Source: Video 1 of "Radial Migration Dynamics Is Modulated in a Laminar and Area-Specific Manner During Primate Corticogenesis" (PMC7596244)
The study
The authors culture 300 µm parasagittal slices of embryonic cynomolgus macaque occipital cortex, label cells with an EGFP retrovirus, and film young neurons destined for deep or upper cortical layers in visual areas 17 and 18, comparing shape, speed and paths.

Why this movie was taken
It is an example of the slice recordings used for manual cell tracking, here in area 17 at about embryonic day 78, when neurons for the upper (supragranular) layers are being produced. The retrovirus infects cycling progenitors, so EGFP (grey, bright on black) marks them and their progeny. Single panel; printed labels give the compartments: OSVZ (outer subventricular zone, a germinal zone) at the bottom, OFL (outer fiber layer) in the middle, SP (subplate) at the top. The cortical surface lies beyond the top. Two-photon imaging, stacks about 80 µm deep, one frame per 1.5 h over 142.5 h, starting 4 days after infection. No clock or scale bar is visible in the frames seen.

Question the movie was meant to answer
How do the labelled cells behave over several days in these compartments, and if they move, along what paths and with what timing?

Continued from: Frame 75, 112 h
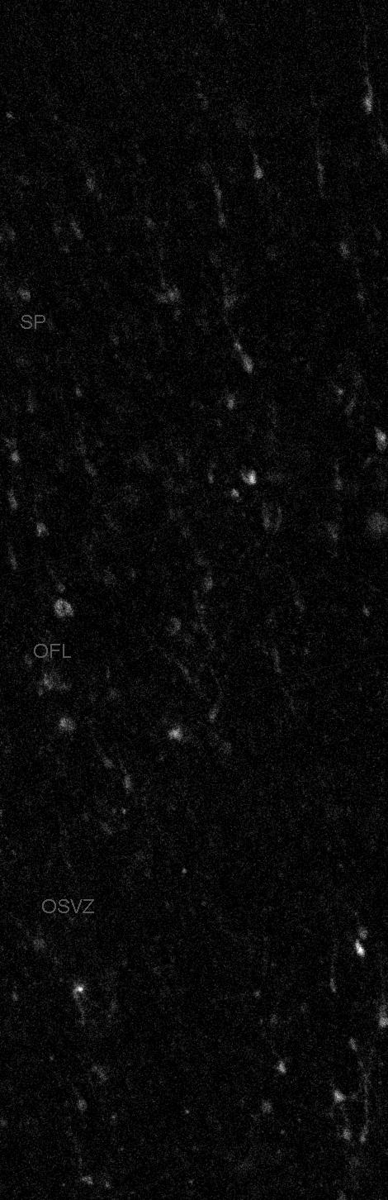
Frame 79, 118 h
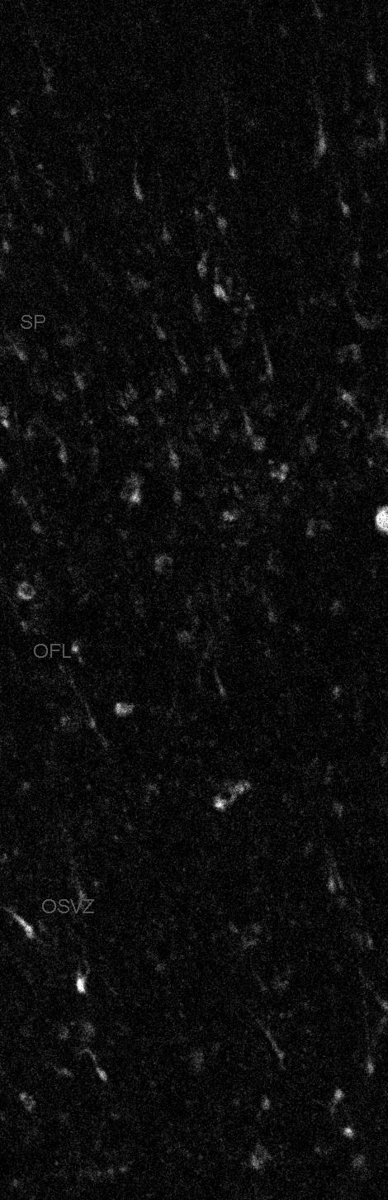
Young neurons keep climbing on separate cycles. The subplate neuron that had stalled behind its leading process stays put until 114 h, creeps by 115 h, then probably takes two longer steps by 118 h. The neuron just beneath it rises slowly, so a pause can end in renewed nuclear advance without followers speeding up.

In the OSVZ, a slender cell with a long surfaceward process climbs past a bright neighbour between 112 and 115 h, again arguing against tissue drift. Another, first clear at 114 h above a bright resident, rises through 118 h. It could be the oblique climber after passing the resident, or the resident's daughter, but neither a continuous track nor a division is seen, and the resident still shows a single soma and a surfaceward process.

The field dims at 117 h and brightens at 118 h, so the many added cells and granular bodies probably reflect detection or depth, not mass arrival. The large round body near the subplate base reappears intensely bright in place, so its fading was probably a change of focus rather than loss of EGFP.

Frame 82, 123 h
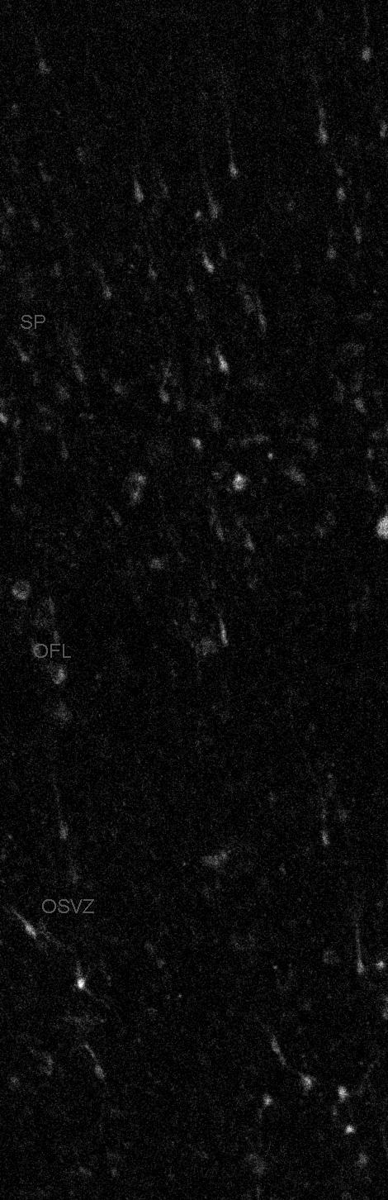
Young neurons keep leaving the OSVZ in bursts. The cell above the bright resident and a long-processed cell deeper in the OSVZ both take their largest steps by 120 h, then slow or nearly stop by 123 h with their leading processes still extended. A third, nearer the OFL, creeps up throughout. The subplate shows a different rhythm: one bipolar neuron barely moves until 121 h, then jumps, while the most superficial neurons with long processes hardly move. Each soma probably advances when its own cytoskeletal pull engages.

The bright OSVZ resident holds its soma in place but shows short, forked surfaceward processes at 120–121 h and a thin oblique one toward the ventricle. It may be a basal radial glial cell remodelling its fibres, or a multipolar cell; no daughters appear, so its earlier rounding did not lead to a visible division.

In the upper OSVZ, a lobed body becomes star-shaped, then elongated, while moving steadily away from the surface, against the neuronal stream. That behaviour suggests microglia, which could hold engulfed EGFP or, if dividing when infected, carry the vector themselves.

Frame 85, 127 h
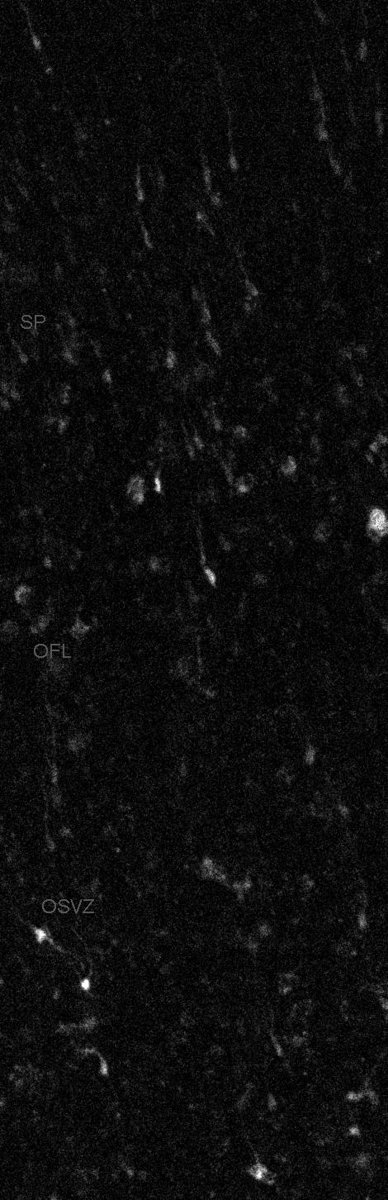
One OFL neuron now shows clearly how the soma follows its leading process. It creeps surfaceward from 123 to 126 h while a long, thin process becomes visible ahead, with a small swelling part-way along. By 127 h the compact soma has jumped to about the swelling's position. This fits nucleokinesis, with the centrosome probably entering the swelling before microtubules and actomyosin pull the nucleus in [PMC7490296], though neither is labelled.

Two neurons leaving the OSVZ instead take their largest step by 124 h, then climb more slowly. In the upper subplate, two long-processed neurons hardly move, while one just beneath steps up by 124 h and stops, again fitting separate cycles.

In the OSVZ, the two bright cells joined by an oblique fibre hold position. The upper becomes more compact by 126–127 h, but no daughters appear. In the upper OSVZ, the lobed body turns ring-shaped at 126 h, then spreads sideways by 127 h, having stopped its drift away from the surface. This supports a phagocyte, probably microglia, rather than a migrating neuron.

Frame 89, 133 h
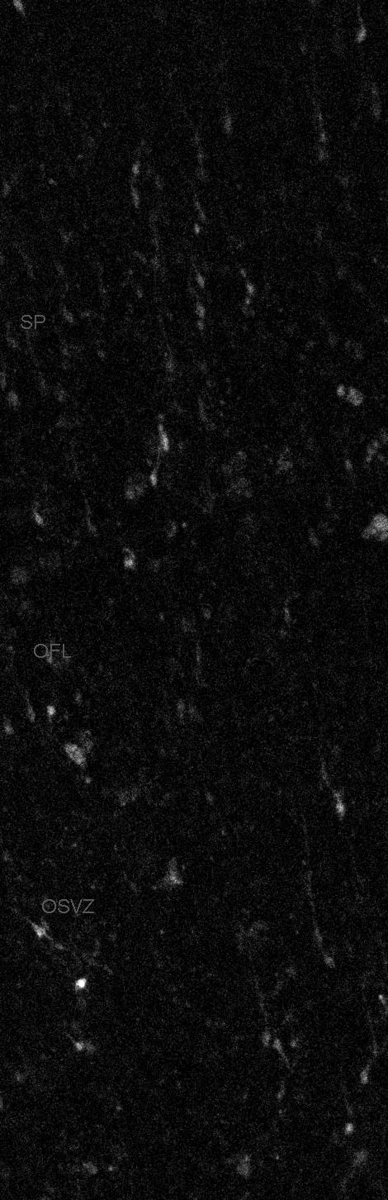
One young neuron makes a sustained climb from the OFL into the lower subplate and overtakes another, so travelling close together does not tie their cycles. The neuron that jumped at 127 h moves up again by 129 and 130 h, slows by 132 h, then takes its longest step by 133 h, passing a bright neighbour that hardly moves. The neighbour's immobility argues against tissue drift and fits repeated nucleokinesis in the climber. In the upper OSVZ, another neuron waits until 129 h, then climbs in each frame behind its leading process.

Most subplate neurons creep or hold, though two superficial ones step up at 133 h.

In the OSVZ, both bright residents hold their somata without dividing. The upper one's oblique fibre now seems to run past the lower cell, so the "joined" reading was probably overlap in projection. Above them, a lobed body reshapes in every frame and shifts sideways, as a microglial cell carrying EGFP debris would.

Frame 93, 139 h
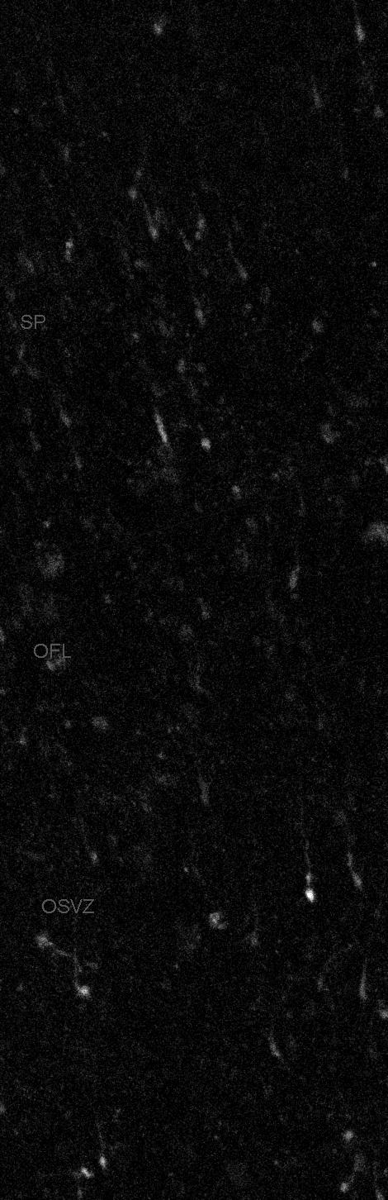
Young neurons near the top of the OSVZ again advance in pulses. One with a very long leading process holds its soma until 135 h, then jumps along that process by 136 h. By 138 h it has become compact and bright, and it barely moves through 139 h. This fits nucleokinesis followed by a pause, although rounding before division is not excluded. A second neuron takes its longest step between 136 and 138 h, while another to its side climbs in every frame. In the subplate, one superficial neuron creeps up until 138 h, while the most superficial and a bright one near the base hold still.

Both bright OSVZ residents stay put without dividing. The lower now shows its own surfaceward process meeting the upper's oblique fibre, so contact is again possible.

In the OFL, a lobed body compacts, brightens, shifts sideways and vanishes by 139 h while neurons stay visible. It is probably a phagocyte leaving the imaged depth, though cell death is possible.

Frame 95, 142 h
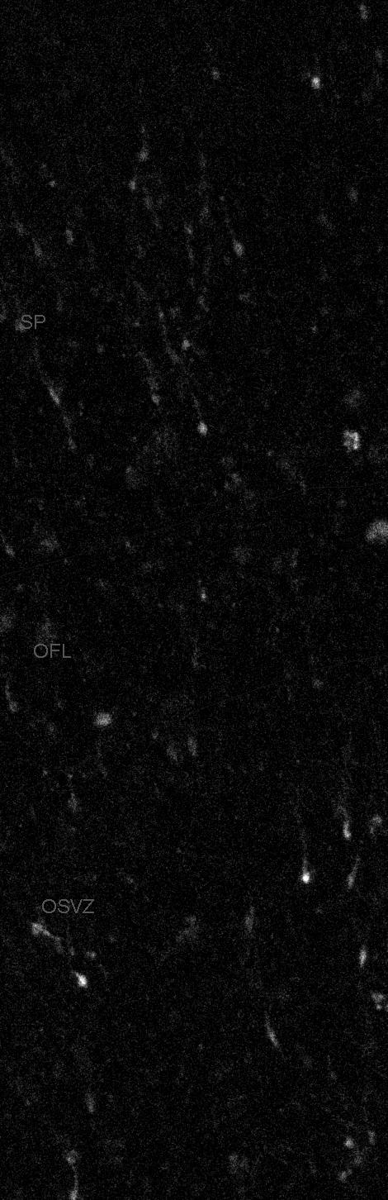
At the end of the recording young neurons are still leaving the OSVZ, each on its own cycle. The fastest probably follows its own oblique leading process toward the surface with a long step by 141 h, and a neighbour deeper down takes a similar step into a compact spindle. Between 141 and 142 h almost everything in the field moves surfaceward together, stationary cells included, so the slice or stage has shifted and most of the apparent advance in the last frame is not migration. The bright compact neuron stays put until 141 h and then moves only with this shift, like both residents. It keeps one soma and a long leading process, favouring a nuclear pause over the pre-division rounding considered at 139 h.

In the subplate, one neuron near the base, still since 133 h, takes a new step by 141 h, while a bright one beside it moves only with the shift. A granular body there is compact at 141 h and lobed by 142 h, probably a phagocyte.

Over six days, the movie shows staggered, stepwise radial exit from an OSVZ that keeps resident, probably dividing progenitors; guidance by radial fibres remains inferred.

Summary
The OSVZ makes young neurons that leave toward the cortical surface while some labelled cells stay behind. At 0 h most EGFP cells lie in the OSVZ, with mixed shapes and orientations, and the subplate is nearly empty. By 18 h a few bipolar cells extend surfaceward processes and begin climbing. By 42 h spindle-shaped neurons are scattered through the OFL and lower subplate, and by 94 h many occupy both. At 118 h long-processed neurons reach the superficial subplate, and at 142 h others are still leaving the OSVZ.

Each soma typically waits behind its leading process, then advances along it, as at 126–127 h; the longest steps cover roughly a third of the OFL's thickness in one frame. This fits nucleokinesis, which in other migrating neurons follows entry of the centrosome into a swelling of the leading process and uses actomyosin and dynein on microtubules [PMC7490296]; radial glial guidance is likely but unlabelled. Resident OSVZ cells, probably basal radial glia, keep their positions. One of them probably divides at 80–86 h and may have done so at 30 h, so production appears to continue during exit. Brightness falls and recovers across the whole field several times, which makes cell counts unreliable.

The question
The movie answers partly. It clearly shows staggered, mostly radial movement from OSVZ through OFL into subplate: compare 0, 42, 94 and 118 h. Some paths are oblique (47–53 h). Timing is individual: cells pause, creep, step or run (55–71 h, 100–105 h, 127–133 h), and neurons pass stationary neighbours (47–52 h, 133 h), which argues against tissue drift. Only the last frame (141–142 h) carries a clear shared shift. Many neurons slow in the subplate, but others pass through (62–71 h, 97–105 h).

It does not show arrival in the cortical plate, final layer or lineage. Without a visible scale bar, absolute speeds cannot be read, and one area and age allow no comparison between areas or between deep-layer and upper-layer neurons.

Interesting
First, some neurons halt for many hours in the subplate while others pass. One spindle cell stays in place from about 39 to 62 h, then probably resumes. In the study's second recording, a marked area 17 neuron pauses about 9 h in the lower subplate and then climbs on. The halts are fairly certain, their cause is not. In mouse slices, active subplate neurons form transient synapse-like contacts on arriving neurons that promote the switch to locomotion [PMC7103628]; these cells are already bipolar, so a different signal may act. Silencing subplate activity or blocking glutamate receptors while tracking cells would test this.

Second, after the probable division at 80–82 h one body climbs the parent's surfaceward fibre through 88–89 h while the other keeps the parent's place. This matches other primate work, where the upper daughter of a basal radial glial cell usually keeps the basal process [PMC6710321]. Confidence is moderate: the movement along the fibre is clear, but the identity of both daughters is not, and dim frames interrupt the track. Sparse multicolour labelling, faster imaging and later HOPX and doublecortin staining would test it.

Third, lobed or granular bodies reshape, become ring-shaped and move sideways or away from the surface (44–45, 118–127, 127–133 h). They may be microglia that engulfed EGFP cells, or microglia that were dividing and took up the retrovirus themselves. In fetal monkey and human germinal zones, microglia envelop neural precursors [PMC8501267], so they may trim the population; clearing slice damage is another possibility. Their behaviour is clear, but their identity is only probable, and dying cells could explain some. IBA1 staining, a live death reporter and microglial depletion would distinguish these.

